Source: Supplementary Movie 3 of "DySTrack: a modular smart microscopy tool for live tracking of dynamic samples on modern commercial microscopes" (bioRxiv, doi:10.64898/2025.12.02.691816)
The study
The authors built software that analyses a quick low-resolution prescan during time-lapse imaging and sends new stage coordinates to the microscope before each high-resolution scan. They try it on tissues of living zebrafish and chick embryos.

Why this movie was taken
It is the centre-of-mass tracking example, on a neuromast (sensory organ) deposited by the lateral line primordium. The embryo (krt15:lyn-RFP; cxcr7b:cxcr7b-EGFP, outcrossed to wild type) was anaesthetised, mounted on its side in agarose at 30-36 hpf and kept at 28°C. Yellow is the membrane label lyn-RFP, used for tracking; magenta is the chemokine receptor Cxcr7b-EGFP, not used for tracking. Both panels are maximum z-projections of the same recording. Right: the stack as acquired with tracking. Left: the "de-registered" stack, with the stage corrections reverted afterwards to reconstruct actual position in space; white/cyan squares mark the software's centroid positions. One frame per 15 min, about 12 h; clock in minutes. Scale bars 20 µm.

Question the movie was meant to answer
How do the position and appearance of the neuromast compare over time in the two views?

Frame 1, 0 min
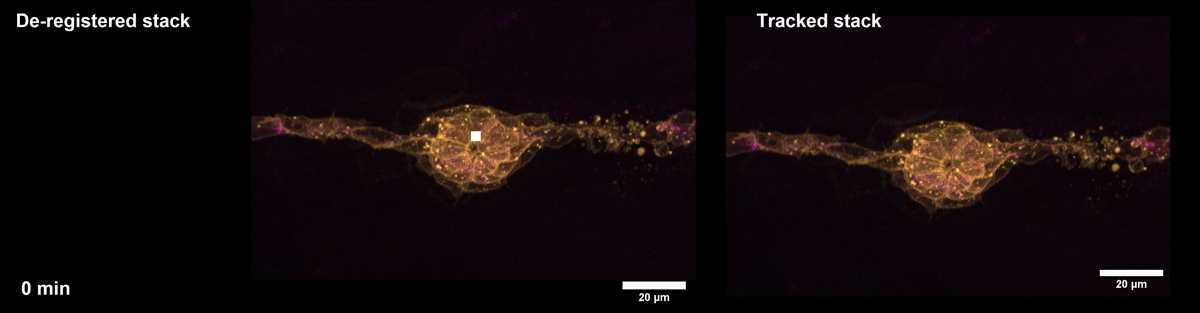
The neuromast is a small mechanosensory organ that the migrating lateral line primordium has left behind on the embryo's flank. In the primordium, FGF signalling organises trailing cells into epithelial rosettes by apical constriction (PMC12190404). Each deposited rosette then matures into central hair cells surrounded by support and mantle cells, while thin chains of interneuromast cells link neighbouring organs. Cxcr7b, expressed in the trailing primordium (PMC11459259), is thought to scavenge the chemokine Cxcl12a and so help create the gradient that guides migration.

Here the organ is already deposited and well assembled. Lyn-RFP outlines wedge-shaped cells converging on a small central focus, probably their constricted apices, with flatter cells wrapping the rim, likely prospective mantle cells. A few fine protrusions reach from the edge. Cxcr7b-EGFP forms bright puncta over a fainter signal that outlines the cells. The puncta fit a scavenger that carries its ligand inward for degradation, as shown for human CXCR7 (PMC2820091). An interneuromast strand is continuous on one side. On the other, it is accompanied by rounded, lyn-RFP-rich bodies, possibly fragments of dying or blebbing cells.

The experiment asks how far the organ is carried as the embryo grows and its tissues shift, and how it remodels meanwhile. Both views start nearly equivalent, so later displacement between them will separate whole-organ movement from changes within the rosette.

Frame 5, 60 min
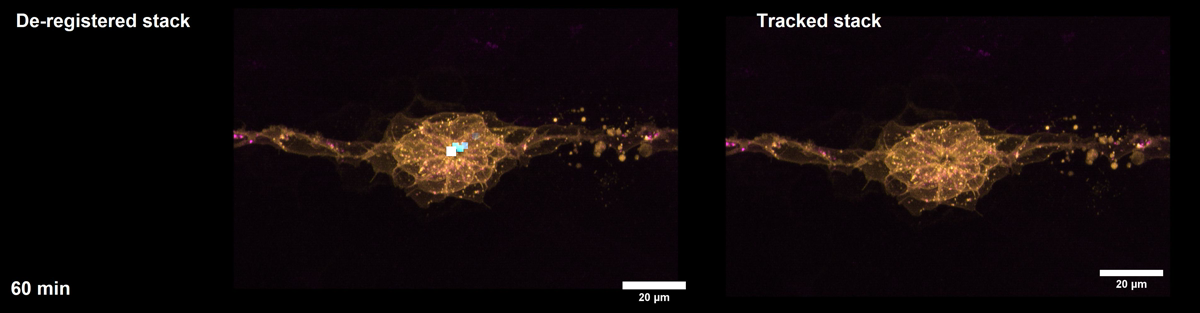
The neuromast is mostly being carried along with its surroundings while its outer cells spread. In the de-registered view the organ shifts roughly 6 µm over the hour, toward the side with the intact interneuromast strand. In the tracked view the strands and the larger lyn-RFP bodies largely keep pace with it, which favours passive transport over migration of the organ; embryo growth, or slow movement of the embryo in its mount, is the probable driver.

Meanwhile the rim cells, compact at first, extend thin, lamella-like sheets with fine filopodia by 30 min and keep them through 60 min. The organ's outline thus broadens along the strand axis, probably through actin-driven protrusion as the cells settle onto their substrate. Wedge-shaped cells still converge centrally, so the rosette persists, although its small dark centre is harder to see in the projection. Cxcr7b-EGFP stays punctate. The bodies beside the strand scatter, exposing a continuous cellular connection there; whether any are being cleared is unclear.

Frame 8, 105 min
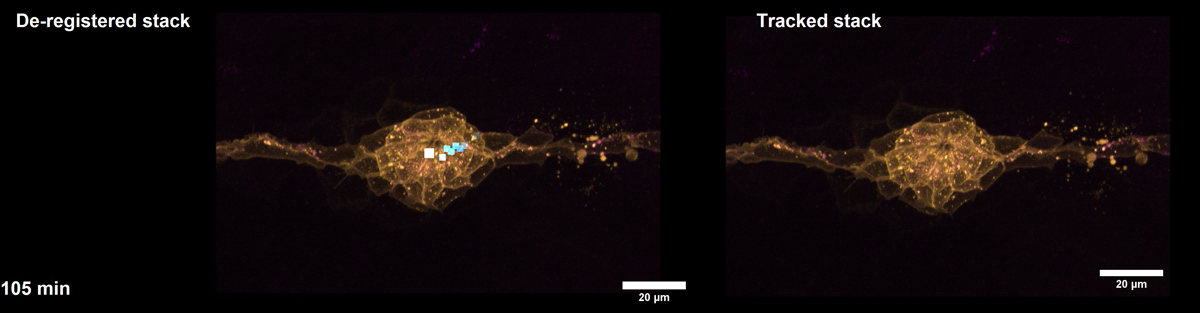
The neuromast keeps being carried in the same direction, and a little faster: the de-registered view shows about 7 µm in 45 min, with the largest step, about 4 µm, between 90 and 105 min. The tracked view keeps it near the centre, and the strands and larger lyn-RFP bodies still broadly accompany it, so whole-tissue displacement or embryo drift remains the likelier cause.

Within the organ, the rosette core rounds up while the flat outer cells keep reshaping. By 90 min lyn-RFP marks a nearly circular border between packed inner cells and thin rim cells; by 105 min that border is less regular and the rim has broad, angular lobes. Such reversible changes suggest shifting junctional tension and actin-driven protrusion rather than steady spreading. The dark central focus shows again at 75-90 min and is distinct at 105 min, with membranes radiating from it, so its earlier fading was probably a projection effect and the apical rosette has persisted. Cxcr7b-EGFP puncta remain abundant; no clear division or cell loss is visible.

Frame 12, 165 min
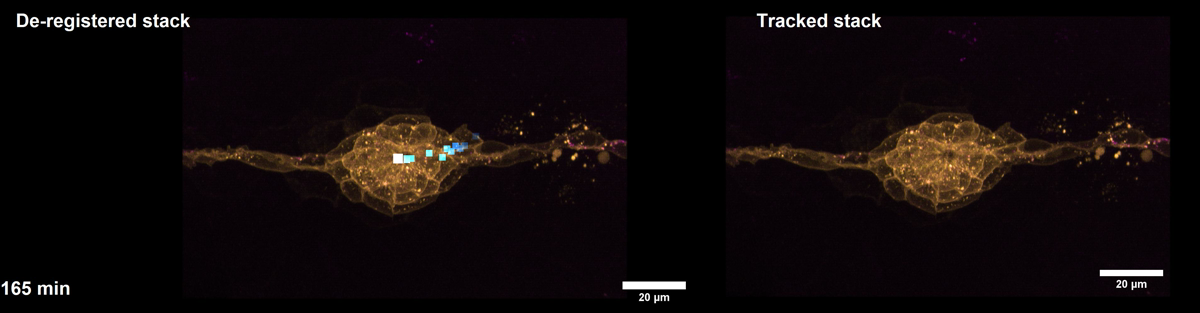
The neuromast keeps being carried toward the same side, about 10 µm over the hour in the de-registered view, fast until 120 min and then more slowly. Faint outlines of large polygonal cells next to the organ, probably overlying skin, move nearly as far, which strengthens the case for whole-tissue or embryo movement. One dim Cxcr7b-EGFP-positive structure away from the organ outpaces it and changes shape, so it is probably an independently moving cell.

In the tracked view, the rim cells remain active. Filopodia near the intact strand are prominent at 120 min and then disappear, while a pointed lamella forms beside the opposite strand by 150-165 min. The smooth border seen at 120 min gives way to lobed cells fitted around the inner rosette, consistent with shifting cortical tension and protrusion. The dark focus persists, so apical organisation appears stable despite this remodelling. Cxcr7b-EGFP becomes more continuous along the strand near the rounded bodies, perhaps through redistribution or a cell entering the field; those larger bodies are not visibly cleared.

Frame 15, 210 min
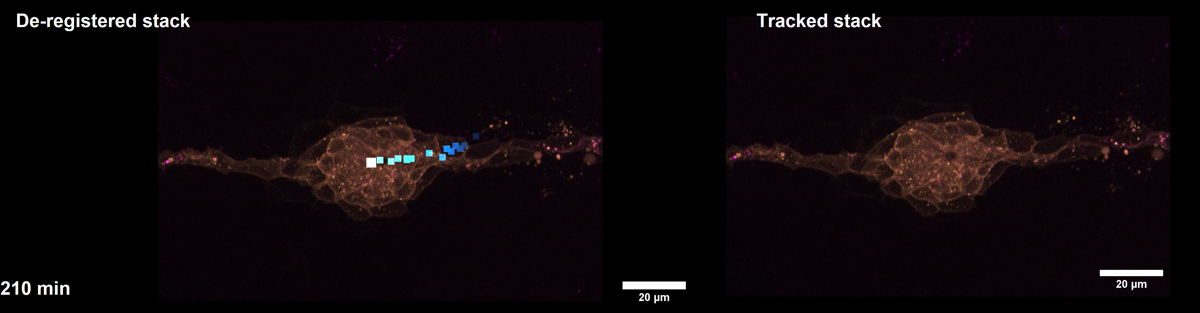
The neuromast is still being carried toward the side with the intact strand, covering about 8-9 µm in 45 min. The steps of roughly 2-3.5 µm per frame are steadier than before. Faint skin outlines again move with it, so tissue or embryo displacement remains the best explanation. The lyn-RFP-rich bodies beside the opposite strand trail the organ slightly, which hints at local stretching as well.

The rim cells keep exchanging protrusions: the pointed lamella near the opposite strand is gone by 180 min, leaving a smoother taper, while flat lobes reshape along the flank. Membranes still radiate around the centre, so the rosette holds while its border changes.

At the far end of the intact strand, a Cxcr7b-EGFP-bright patch shows from 180 to 210 min, with the strand looking thicker there by 195 min. It lies at the very limit of the field, where similar bright puncta sat during the first hour or so, so it may be part of an interneuromast cell moving in and out of view. Lyn-RFP dims by more than a third in all cells between 180 and 195 min while Cxcr7b-EGFP in the same cells hardly changes. So abrupt and uniform a drop in one marker is not a change in expression or focus; it probably reflects imaging or display scaling.

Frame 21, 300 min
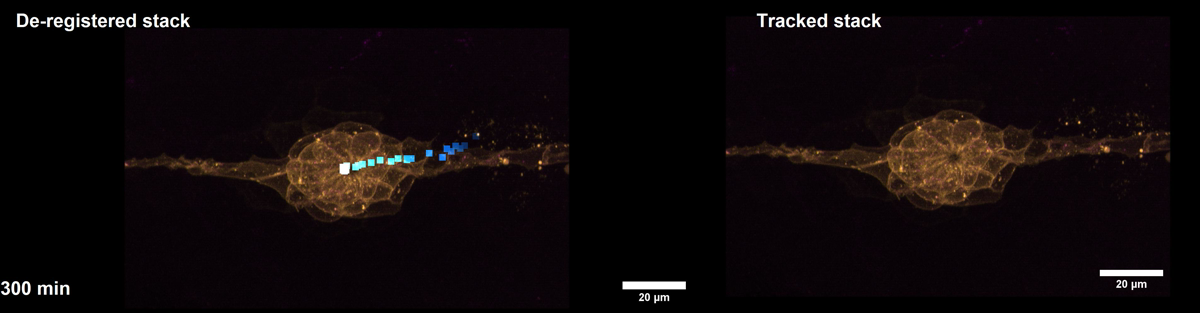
The neuromast's transport slows while its rosette stays in place. The de-registered organ moves only about 8-9 µm in 90 min, roughly half the earlier rate, in uneven steps and with almost no advance in the last one, from 285 to 300 min. Faint skin outlines beside it shift in the same direction, so tissue or embryo movement remains the likeliest driver. One skin-cell junction falls behind by some 3 µm, so organ and skin may be shearing slightly.

Within the organ, the petal-like pattern becomes easier to read: rounded cell bodies form a scalloped ring, and membranes radiate inward to a dark focus that is especially clear at 300 min. This fits a persistent apical constriction, and perhaps tighter radial packing. Rim cells still reshape: near the opposite strand, angular lamellae appear by 270 min and a spiky edge remains at 300 min.

Lyn-RFP brightens in all cells between 210 and 225 min, supporting an imaging cause for its earlier dimming. The Cxcr7b-EGFP patch on the far strand is lost at the same step, although Cxcr7b-EGFP in the organ stays level. The lyn-RFP change therefore does not explain the loss; the patch sat at the limit of the field and has probably moved out of view, so receptor downregulation cannot be inferred.

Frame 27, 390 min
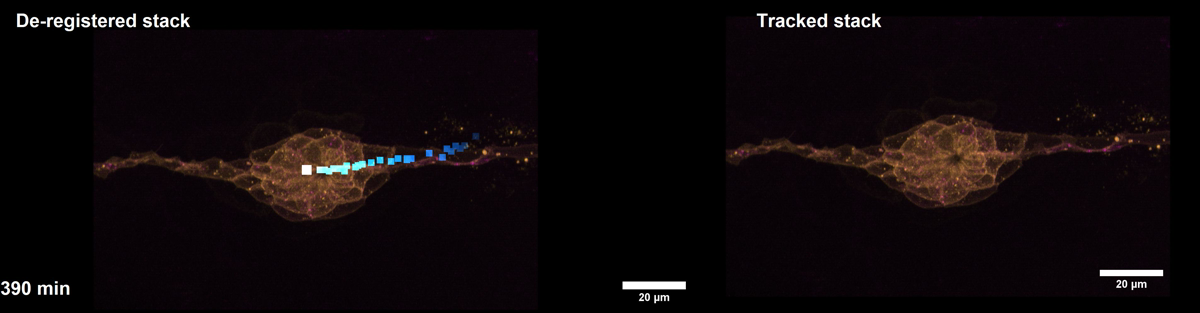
The neuromast is again being carried toward the intact strand after its brief pause. Its dark focus advances about 9 µm in 90 min, in steady small steps until a larger last one. Faint skin outlines shift the same way, supporting tissue or embryo movement. The centroid travels slightly farther, about 12 µm, and ends farther ahead of the focus, so part of its advance probably reflects changing shape rather than transport.

Rim cells are reshaping the organ into a longer taper toward the intact strand. Near the opposite strand, the spiky lamellae first round up into a lobe, which carries a long, thin filopodium at 330 min and is smooth by 345 min. That lobe then flattens again into a broad sheet with an angular free edge by 375-390 min, so the rim cells switch between rounded and spread shapes within an hour. Membranes still radiate around the focus, so the apical rosette appears stable.

Along the opposite strand, Cxcr7b-EGFP becomes a thin, continuous line by 390 min, with fewer rounded bodies on it. This may be a stretched interneuromast process or a nearby Cxcr7b-positive cell. Cxcr7b-EGFP puncta also seem to stand out more within the organ, but their brightness stays level while lyn-RFP dims, so the changed signal balance explains this without any rise in receptor.

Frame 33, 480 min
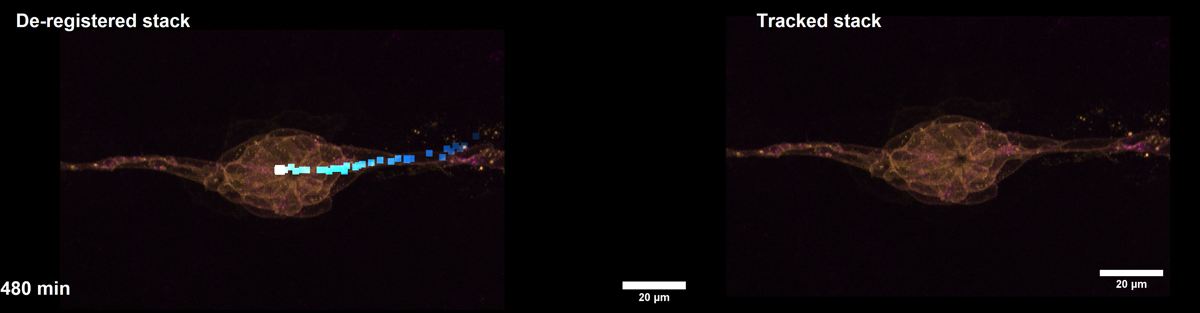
The neuromast keeps being carried toward the intact strand at about the same average rate, with its focus advancing roughly 9 µm in 90 min. The faint skin outlines move the same way but trail by some 2-4 µm. Tissue or embryo movement remains the best explanation for most of the travel, with some sliding or shear between organ and skin. The centroid briefly steps back at 435 min and barely advances after 465 min; such small reversals could reflect changing organ shape as much as movement.

The rim cells are redistributing between the two poles. The long taper toward the intact strand shortens, leaving a clearer boundary where a narrower, smoother strand joins the organ, so that elongation was reversible. At the opposite pole, thin cells draw out into a smooth wedge along the strand, probably through protrusion, local tension or both. Membranes still radiate to the dark focus, so apical organisation survives this remodelling.

Cxcr7b-EGFP puncta become easier to see along the intact strand. On the opposite strand, the continuous line gives way to a bright distal patch, perhaps a shape-changing Cxcr7b-positive cell or interneuromast process. At 480 min an elongated cloud of fine, lyn-RFP-bright puncta, absent one frame earlier, lies along one edge of that strand, perhaps vesicles inside an unlabelled cell that has just arrived.

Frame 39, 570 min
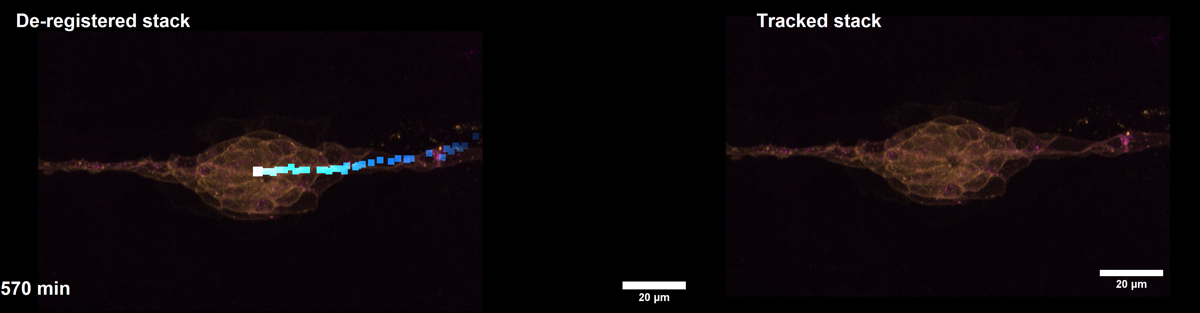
A speckled, otherwise unlabelled cell, probably a macrophage, travels along the opposite strand to the neuromast's flank. The cloud of fine lyn-RFP-bright puncta that lay against the strand at 480 min carries a brighter body at 495 min; by 510 min a similar body and cloud lie near the organ, up to about 29 µm farther on. At 540 min the puncta line the organ's edge, and by 555 min they are gone. In larvae, macrophages crawl on interneuromast cells at 0.2-2 µm/min (PMC9285731), which fits this pace. A pigment cell or loose debris is less likely.

The organ is still carried toward the intact strand, its focus advancing about 10 µm in 90 min. Faint skin outlines follow but trail by 3-4 µm. The centroid moves only about 7 µm and ends nearer the focus, which fits a more symmetrical outline.

At the intact-strand pole, small rounded membrane profiles crowd the junction until 495 min, then diminish as the bowed strand straightens by 525 min, suggesting tension or realigned cells. Thin cells at the opposite pole form an angular lamella and a rounded flank lobe by 570 min. Membranes still radiate to the focus.

The Cxcr7b-EGFP patch on the opposite strand becomes compact and moves roughly 8-10 µm closer to the organ, past nearly stationary lyn-RFP-rich bodies. Broad, lyn-RFP-outlined membrane encloses it, favouring a reshaping, perhaps migrating, interneuromast cell over passive stretching.

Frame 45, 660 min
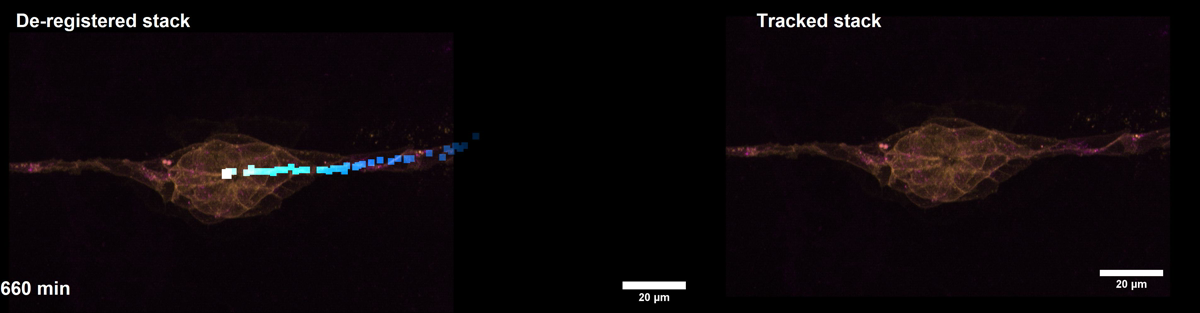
A small group of rounded bodies, positive for both lyn-RFP and Cxcr7b-EGFP, appears and condenses near the neuromast's intact-strand pole. One is barely visible at 585 min. By 600 min it is a diffuse sphere about 4 µm across beside the organ, with a second overlying the rosette. By 615 min both are compact and bright; then they converge near the strand junction, where two small bodies, each about 1.5-2 µm across, lie side by side at 645-660 min. Their smooth, filled look suggests apoptotic fragments; the shared travel and shrinkage would fit phagosomes inside an unlabelled macrophage, though no engulfing cell or dying source cell is visible. In larvae, one or two macrophages usually lie within 25 µm of a posterior neuromast even without injury (PMC7820375).

The rosette keeps its radiating membranes and dark focus. Nearby rim cells draw into angular sheets around a dark gap by 660 min, probably under local tension. On the opposite strand, the compact Cxcr7b-EGFP patch spreads along the cell toward the organ, consistent with cell elongation. Transport continues at about 10 µm in 90 min.

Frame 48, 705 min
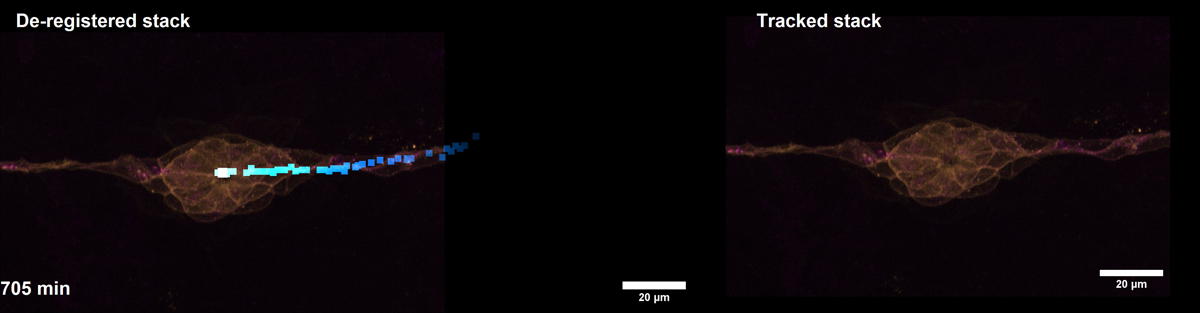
Something, probably a macrophage, carries the doubly labelled bodies away from the neuromast and out of the field. From the intact-strand pole at 660 min, at least one body crosses to the organ's other flank by 675 min, about 12 µm in 15 min, with a few finer puncta beside it. By 690 min a pair lies outside the rosette, and a file of puncta stretches some 15-20 µm farther outward. By 705 min the pair is out of view, but a cluster of puncta remains still farther from the organ, almost at the limit of the field. Neither strand nor skin outlines share this travel. Bodies and puncta that leave in the same direction fit vesicles and phagosomes inside one elongated, crawling cell, and larval macrophages move at 0.2-2 µm/min (PMC9285731). The carrier itself stays unlabelled, and degradation or a change of depth could add to the pair's disappearance.

Fine filopodia-like processes appear at the junction at 675 min and are largely gone by 705 min. The dark gap there narrows and closes as the rim cells reshape, leaving a smoother boundary around the rosette, whose radiating membranes persist. Transport slows to roughly 2 µm over 45 min and stops in the last step; given the earlier pause, this may not be final.

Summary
The neuromast is a deposited epithelial rosette: inner cells converge on a small central focus, probably their constricted apices, while thin outer cells wrap them and interneuromast strands join both ends. Over 705 min it travelled roughly 80 µm toward the intact strand and about 10 µm across that axis, the latter mostly in the first 300 min. It paused near 300 min and slowed again in the last frames. Faint skin outlines made most of the same journey, so tissue or embryo displacement is the main cause. The skin lagged by about 7-18 µm from 165 min on, so local stretching, shear or some movement of the organ itself may add to it.

The rosette stayed recognisable while its rim cells remodelled reversibly. They spread by 30-60 min, exchanged lamellae and filopodia, and lengthened the intact-strand taper by 390 min before shortening it by 480 min. Lyn-RFP-rich bodies beside the opposite strand became fewer, partly because some slid out of view. A Cxcr7b-EGFP patch there moved toward the organ by 570 min, then spread along its cell. A speckled, unlabelled cell passed along that strand to the organ at 480-540 min. At 585-705 min, doubly labelled bodies appeared, condensed and left the organ. No division was clearly visible.

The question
The movie answers this clearly for position. In the de-registered view the neuromast travels unevenly for about 80 µm; by 705 min its centre lies beyond the edge of the original field (compare 0, 570 and 705 min). In the tracked view its focus stays within about 6 µm of where it began, so its cells can be followed.

Appearance is answered well but less completely. Both views show the same images, so the same remodelling: early rim spreading (0 and 165 min), a clear radial rosette (300 min) and changing tapers (570 and 705 min). Lyn-RFP falls to about half, with a sharp dip at 195-210 min that spares Cxcr7b-EGFP; Cxcr7b-EGFP falls by about a third, mostly before 165 min. The gradual loss is probably partly bleaching and the dip an imaging effect, so the growing prominence of Cxcr7b does not mean more receptor. The movie cannot separate growth from embryo drift.

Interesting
1. Rim cells remodel repeatedly around a persistent central focus. The apical rosette may be mechanically insulated from tension along the strands. I am confident of the pattern, not the cause. Laser-cutting a strand, or imaging myosin and junction markers, would test this.

2. Unlabelled cells seem to visit the organ. Fine puncta and a bright body travel along the opposite strand to its flank at 480-540 min. Doubly labelled bodies then shrink and pair at 600-660 min, cross about 12 µm by 675 min, and leave with a file of puncta by 705 min. Macrophages carrying apoptotic fragments are the likeliest explanation; their known speed in larvae fits (PMC9285731). Confidence is moderate, because neither a carrier's outline nor a dying cell is seen. An mpeg1 reporter with a caspase sensor would show both, and macrophage depletion should leave the bodies in place.

3. The Cxcr7b-EGFP patch moves about 8-10 µm toward the organ between 480 and 570 min, then spreads along the strand. An interneuromast cell may be migrating or elongating, or receptor-bearing vesicles may be redistributing within it. I am confident of the movement, unsure of the mechanism. Mosaic membrane and nuclear labels would distinguish these; cxcr7b mutants would test whether the receptor matters.

